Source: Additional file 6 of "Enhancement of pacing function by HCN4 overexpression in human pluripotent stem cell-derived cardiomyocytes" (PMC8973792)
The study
The authors insert human HCN4, which encodes a channel that carries the pacemaker current, together with EGFP into the AAVS1 locus of human induced pluripotent stem cells. They differentiate the cells into cardiomyocytes, purify them in glucose-free lactate medium, and test what the added HCN4 does to spontaneous beating and pacing in culture.

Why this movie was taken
It is the no-treatment control of a drug-response set; the companion movies show HCN4-overexpressing cardiomyocytes with 10 µmol/L ivabradine (an HCN channel blocker) or 1 µmol/L isoproterenol (a β-adrenergic agonist). For beating counts, purified cells were plated at 100,000 per cm² on laminin-fragment (iMatrix-511)-coated plates, incubated for 4 days and watched for 15 s under an optical microscope. Single panel, transmitted light, no fluorescent marker shown; the dark corners are the edge of the microscope field. No clock or scale bar is visible; frame interval, magnification and differentiation day are not stated for this movie.

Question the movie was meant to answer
Do these cardiomyocytes contract spontaneously without drug, and if so, how often and how regularly?

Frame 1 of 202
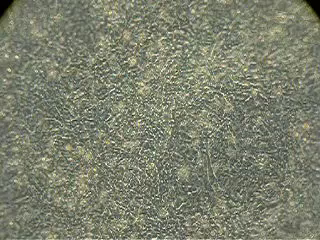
These human iPSC-derived cardiomyocytes, presumably the HCN4-overexpressing line since this is its no-drug control, have settled into a near-continuous sheet. Refractile cell borders and short, elongated processes cover almost the whole field, with no large bare gaps, and a few rounder, out-of-focus bodies are probably loosely attached or dead cells lying on top. A layer this dense should let neighbours touch and couple, though gap junctions cannot be seen here.

In pacemaking cells generally, HCN4 opens when the membrane repolarises and admits a mainly sodium inward current. This current, together with calcium cycling from the sarcoplasmic reticulum, drifts the membrane to threshold; the action potential then brings calcium in, triggers more release and shortens the sarcomeres. Cyclic AMP binds HCN4 and eases its opening, which is part of how isoproterenol speeds beating, while ivabradine blocks the channel and slows it. The untreated sheet supplies the baseline rate and regularity against which both drugs are judged.

One frame cannot tell a resting sheet from one caught mid-beat. Transmitted light reports neither voltage nor calcium, so the evidence for firing will be cells shortening and tugging their neighbours, then returning to the same positions.

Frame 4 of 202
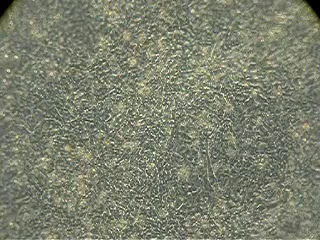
The sheet is probably relaxing from a contraction already under way when the recording opened. Between frames 1 and 4 the cells slide back toward resting positions, most of the way by frame 3. The patch with bodies lying on it recoils outward, while patches elsewhere recoil in other directions. Stage movement would carry every cell the same way, so it can explain at most a small part of this shift.

Recoil in several directions fits many cells letting go together. In cardiomyocytes generally, calcium is pumped back into the sarcoplasmic reticulum and extruded by sodium-calcium exchange; cross-bridges then detach, and stretched neighbours and laminin adhesions pull the cells back to length. Transmitted light shows only the recoil, not the calcium.

The displacements are tiny, well under one per cent of the field width, as expected where attached neighbours pull against one another. The upstroke came before the first frame, so there is no full beat to time yet, and the firing site cannot be placed.

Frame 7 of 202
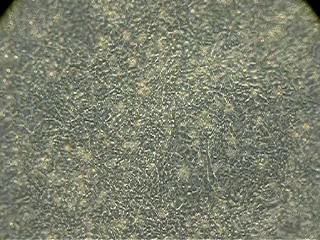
The sheet finishes relaxing and comes to rest. The last of the recoil fades over frames 5 and 6, and by frame 7 the cells, the long processes and the bodies lying on them hold still together. The earlier outward shift of the patch was therefore probably the tail of a relaxation; a starting twitch would have grown or spread to neighbours.

This is mechanical diastole. Cytosolic calcium should now be low and few cross-bridges attached, while HCN4 current and sodium-calcium exchange probably carry the membrane toward threshold. That slow depolarisation moves nothing and cannot be seen here. The return to a steady resting position, with no residual creep, suggests that calcium was cleared well enough to release the sarcomeres. Whether the cells will fire again unprompted is the test of automaticity, and there is still no interval to measure.

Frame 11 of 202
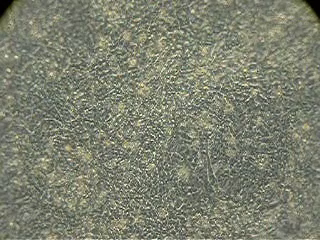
The sheet rests until frame 10 and then begins to contract. Between frames 10 and 11 cells across much of the field start to move at once, reaching about a quarter of the displacement of a full beat. The softened texture beside the processes belongs to this movement, and the bodies on the sheet begin to ride with the cells beneath them.

The start is abrupt after several still frames. That is what a regenerative action potential would give: slow depolarisation reaches threshold, calcium enters through L-type channels, the sarcoplasmic reticulum releases more, and the sarcomeres shorten. Neither voltage nor calcium is reported here, so this chain is inferred from the mechanics. No drug was added and no pacing is described for this assay, so the cells have probably fired on their own. Near-simultaneous movement across a confluent sheet suggests electrical coupling between neighbours, since isolated cells would start at scattered times. One onset cannot give a rate.

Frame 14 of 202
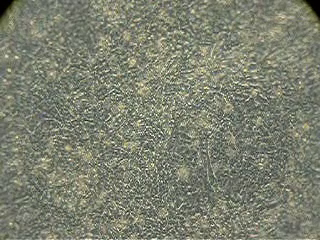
The sheet reaches the peak of its contraction and starts to let go. The cells shorten quickly through frame 12, are most displaced at frame 13 and have begun to recoil by frame 14. The upstroke takes only two to three frames. The movement remains small, typically about a tenth of one per cent of the field width, which is why single pictures look so alike.

Adjacent patches are pulled in different directions. Shortening cells gather some regions inward, and their attached neighbours are dragged and slightly stretched, as expected in a confluent sheet held on laminin. Peak shortening should come when enough troponin is calcium-bound to hold many cross-bridges; as the sarcoplasmic reticulum takes calcium back, force falls and elastic recoil takes over. The directed pull with the start of a return shows contraction, which compression flicker would not produce. With one peak there is still no interval to time.

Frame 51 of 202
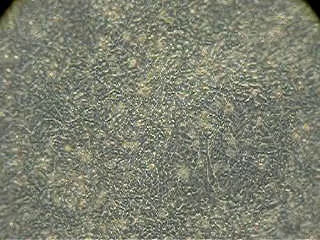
The sheet beats rhythmically through this interval. It relaxes by about frame 20, contracts again from frame 24 to a peak at 26, and again from about frame 37 to a peak at 39; frame 51 catches the start of the next contraction. Successive onsets from frame 11 onward are 13.2, 13.5 and 13.0 frames apart. Each beat rises in two to three frames, recoils over about six, and leaves a rest of four or five.

The fast pull, slower release and pause are the mechanical form expected of a calcium-driven twitch. The rest should be the time when HCN4 current and calcium cycling rebuild toward threshold, so its even length suggests a steady pacemaking process, though other currents could set it too. The cells return to the same positions after each beat, so no shortening accumulates. An abrupt texture change at frame 46 falls late in relaxation, moves no cells and is only the picture being refreshed. If the 202 frames span the 15 s observation, which is not stated, beats come about once a second.

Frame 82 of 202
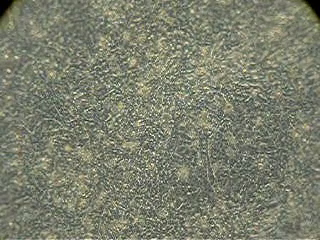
The sheet keeps its rhythm through this interval. Contraction peaks at frames 53, 66 and 80, with new beats starting near frames 64 and 77, and frame 82 catches the cells recoiling with more than half of the displacement still to release. Each contraction is nearly the same size as the last.

Even amplitude suggests that each action potential triggers a similar calcium release, so the sarcoplasmic reticulum is probably refilled to a similar level before the next beat. A sheet that reloaded poorly would tend to weaken or alternate between strong and weak beats, and neither appears. Relaxation takes roughly two to three times as long as the upstroke. This fits force falling only as fast as calcium is removed and cross-bridges detach, with ATP needed for both. No gap opens and no cells stay drawn together, so there is no sign of contracture or detachment. The movement shows regular automatic beating of the sheet, but not how much HCN4 current contributes to it.

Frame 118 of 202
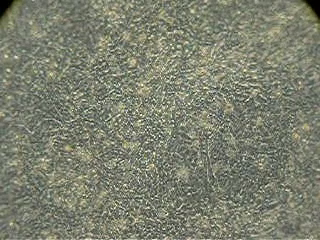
The sheet rests, then beats twice more and begins a third. It is relaxed by about frame 86, contracts from frame 91 to a peak at 93 and from 104 to a peak at 106, and in frame 118 has just started to pull again.

The beat involves nearly the whole sheet. Patches across the field move with the same rhythm, and their movements start within about one and a half frames of one another, with several patches toward one side of the field leading. If the recording spans 15 s, that spread is about a tenth of a second. Such tight timing suggests an action potential carried from cell to cell, probably through gap junctions; independently firing cells would drift out of step. The leading side could lie nearer to the firing site, but early-shortening cells also drag later neighbours, so movement alone cannot place it. The wavier fine processes are a difference in texture and need not mean slack. No lasting shortening remains after either completed beat.

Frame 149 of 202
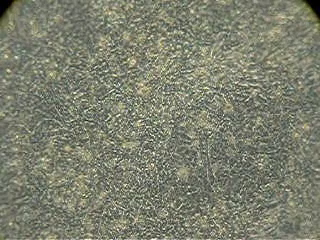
The sheet beats steadily through this interval. Contraction peaks at frames 120, 133 and 147, with onsets near frames 131 and 145, and frame 149 finds the cells a little under halfway through recoil. The softening and sharpening of cell borders around the overlying bodies accompanies these small pulls and returns. An abrupt texture change at frame 136 is a picture refresh and does not alter the timing.

The paired long processes take part slightly. At each peak the two ends of the pair move a little apart and then come back, so they are probably being stretched by cells shortening around them. Whether these processes belong to weakly contracting cardiomyocytes or to leftover non-muscle cells cannot be told without staining. Elsewhere some patches are drawn together while neighbours are stretched by a few per cent. Active cells therefore probably work against passive or less active ones, and part of their force goes into internal strain, which would help explain why a coordinated beat moves the sheet so little.

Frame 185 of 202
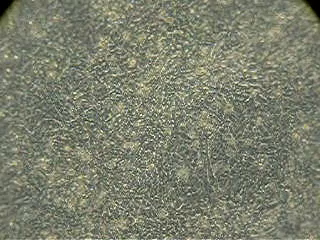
The sheet beats twice more and starts a third contraction. It pulls from frame 158 to a peak at 160 and from about 171 to a peak at 174, and frame 185 shows the first small displacement of the next beat. The onsets are 13.4 to 13.5 frames apart, as even as the frame spacing can resolve.

Such constancy without drug suggests one dominant pacemaking site, or several sites entrained through cell coupling, since competing sites would tend to produce early beats or changes in the pattern of pull. None is seen. In hiPSC-derived beating clusters recorded with electrodes elsewhere, intervals vary by about 3 per cent without drug (PMC6773847), so regularity of this order is ordinary for such cells. The abrupt change in texture and the small dark patch near frame 181 falls in the rest between beats and moves no cells; it is a picture refresh. The cells come back to length each time, with no contracture or rounding. HCN4 current itself is not reported.

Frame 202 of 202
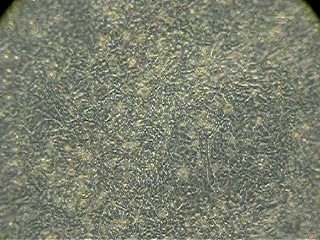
The sheet ends the recording in mid-beat. It peaks at frame 187, relaxes by about frame 193 and rests, then contracts again from frame 198 to a peak near 200; frame 202 catches it early in recoil. The texture change just before the end accompanies this contraction. Each cell moves so little that the bodies keep nearly the same spacing, but their patches still pull and return together.

The last beats are as large as the early ones and come at the same spacing, so the rhythm neither tires nor drifts over the recording. Near-complete relaxation between beats argues against calcium overload or contracture. The sheet is still attached and confluent.

The cells therefore contract spontaneously and regularly without drug. What drives each return to threshold is not visible: HCN4 current, calcium cycling and other inward currents could all contribute. Separating them would need voltage or calcium recording, or comparison with the blocked and stimulated cultures.

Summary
These human iPSC-derived cardiomyocytes, presumably the HCN4-overexpressing line, form a dense, attached sheet that beats throughout the recording. The first frame catches a contraction that is probably already relaxing. Fifteen further contractions start near frames 11, 24, 37, 50, 64, 77, 91, 104, 118, 131, 145, 158, 171, 185 and 198. In each, the cells shorten within two to three frames, recoil over about six and rest for four or five.

The movement is very small, typically about 0.1 per cent of the field width and at most about 0.3 per cent, so it is nearly lost in still frames. It is nonetheless coordinated: about nine in ten patches of the sheet follow the same rhythm, starting within about one and a half frames of one another. Lasting texture changes near frames 46, 91, 136 and 181 are picture refreshes every 45 frames and do not set the beat. In pacemaking cells generally, HCN4 current and calcium cycling bring the membrane to threshold, calcium shortens the sarcomeres, and its clearance relaxes them.

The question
The movie answers it. The cells contract spontaneously without added drug, every 13.4 frames on average. Intervals range from 13.0 to 13.9 frames, a variation of about 2 per cent, part of which is frame sampling; no beat is skipped or early, and contraction size stays nearly constant. If the recording spans the stated 15 s, which this file does not confirm, the rate is about 60 per minute. hiPSC-derived clusters recorded elsewhere averaged 1.26 Hz with about 3 per cent variation (PMC6773847).

The companion movies, which show other fields of cells, support a biological source. The beat spacing is about 19.8 frames with ivabradine and 7.4 with isoproterenol. If all three share a frame rate, that is roughly two thirds and 1.8 times the drug-free rate. The directions fit HCN block and β-adrenergic drive. One field per condition cannot establish effect size, and isoproterenol also acts on calcium handling. HCN4's own share still needs a comparison with non-overexpressing cells.

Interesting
First, a well-coordinated beat moves the cells very little. Some patches are drawn together while neighbours are stretched by a few per cent, so laminin adhesion and balanced pull probably hold contraction nearly isometric; immature myofilaments could add to this. I am confident the motion is small, less so why. Traction force microscopy with calcium imaging, on soft and stiff substrates, would separate restrained force from weak force.

Second, several patches toward one side of the field start slightly ahead of the rest, in the same pattern from beat to beat. This could mean that a wave enters from that side, or that early-shortening cells drag passive neighbours. Confidence in the timing pattern is moderate and in its cause low. Fast voltage or calcium mapping would find the firing site, and partial gap-junction block should widen the spread if coupling sets it.

Third, the two ends of the paired long processes move slightly apart at each peak, so they are probably stretched by cells around them. They could be weakly contracting cardiomyocytes or leftover non-muscle cells. Confidence is low, because the shift is close to the limit of measurement. Staining for cardiac troponin T, vimentin and connexin 43 after motion mapping would test it.

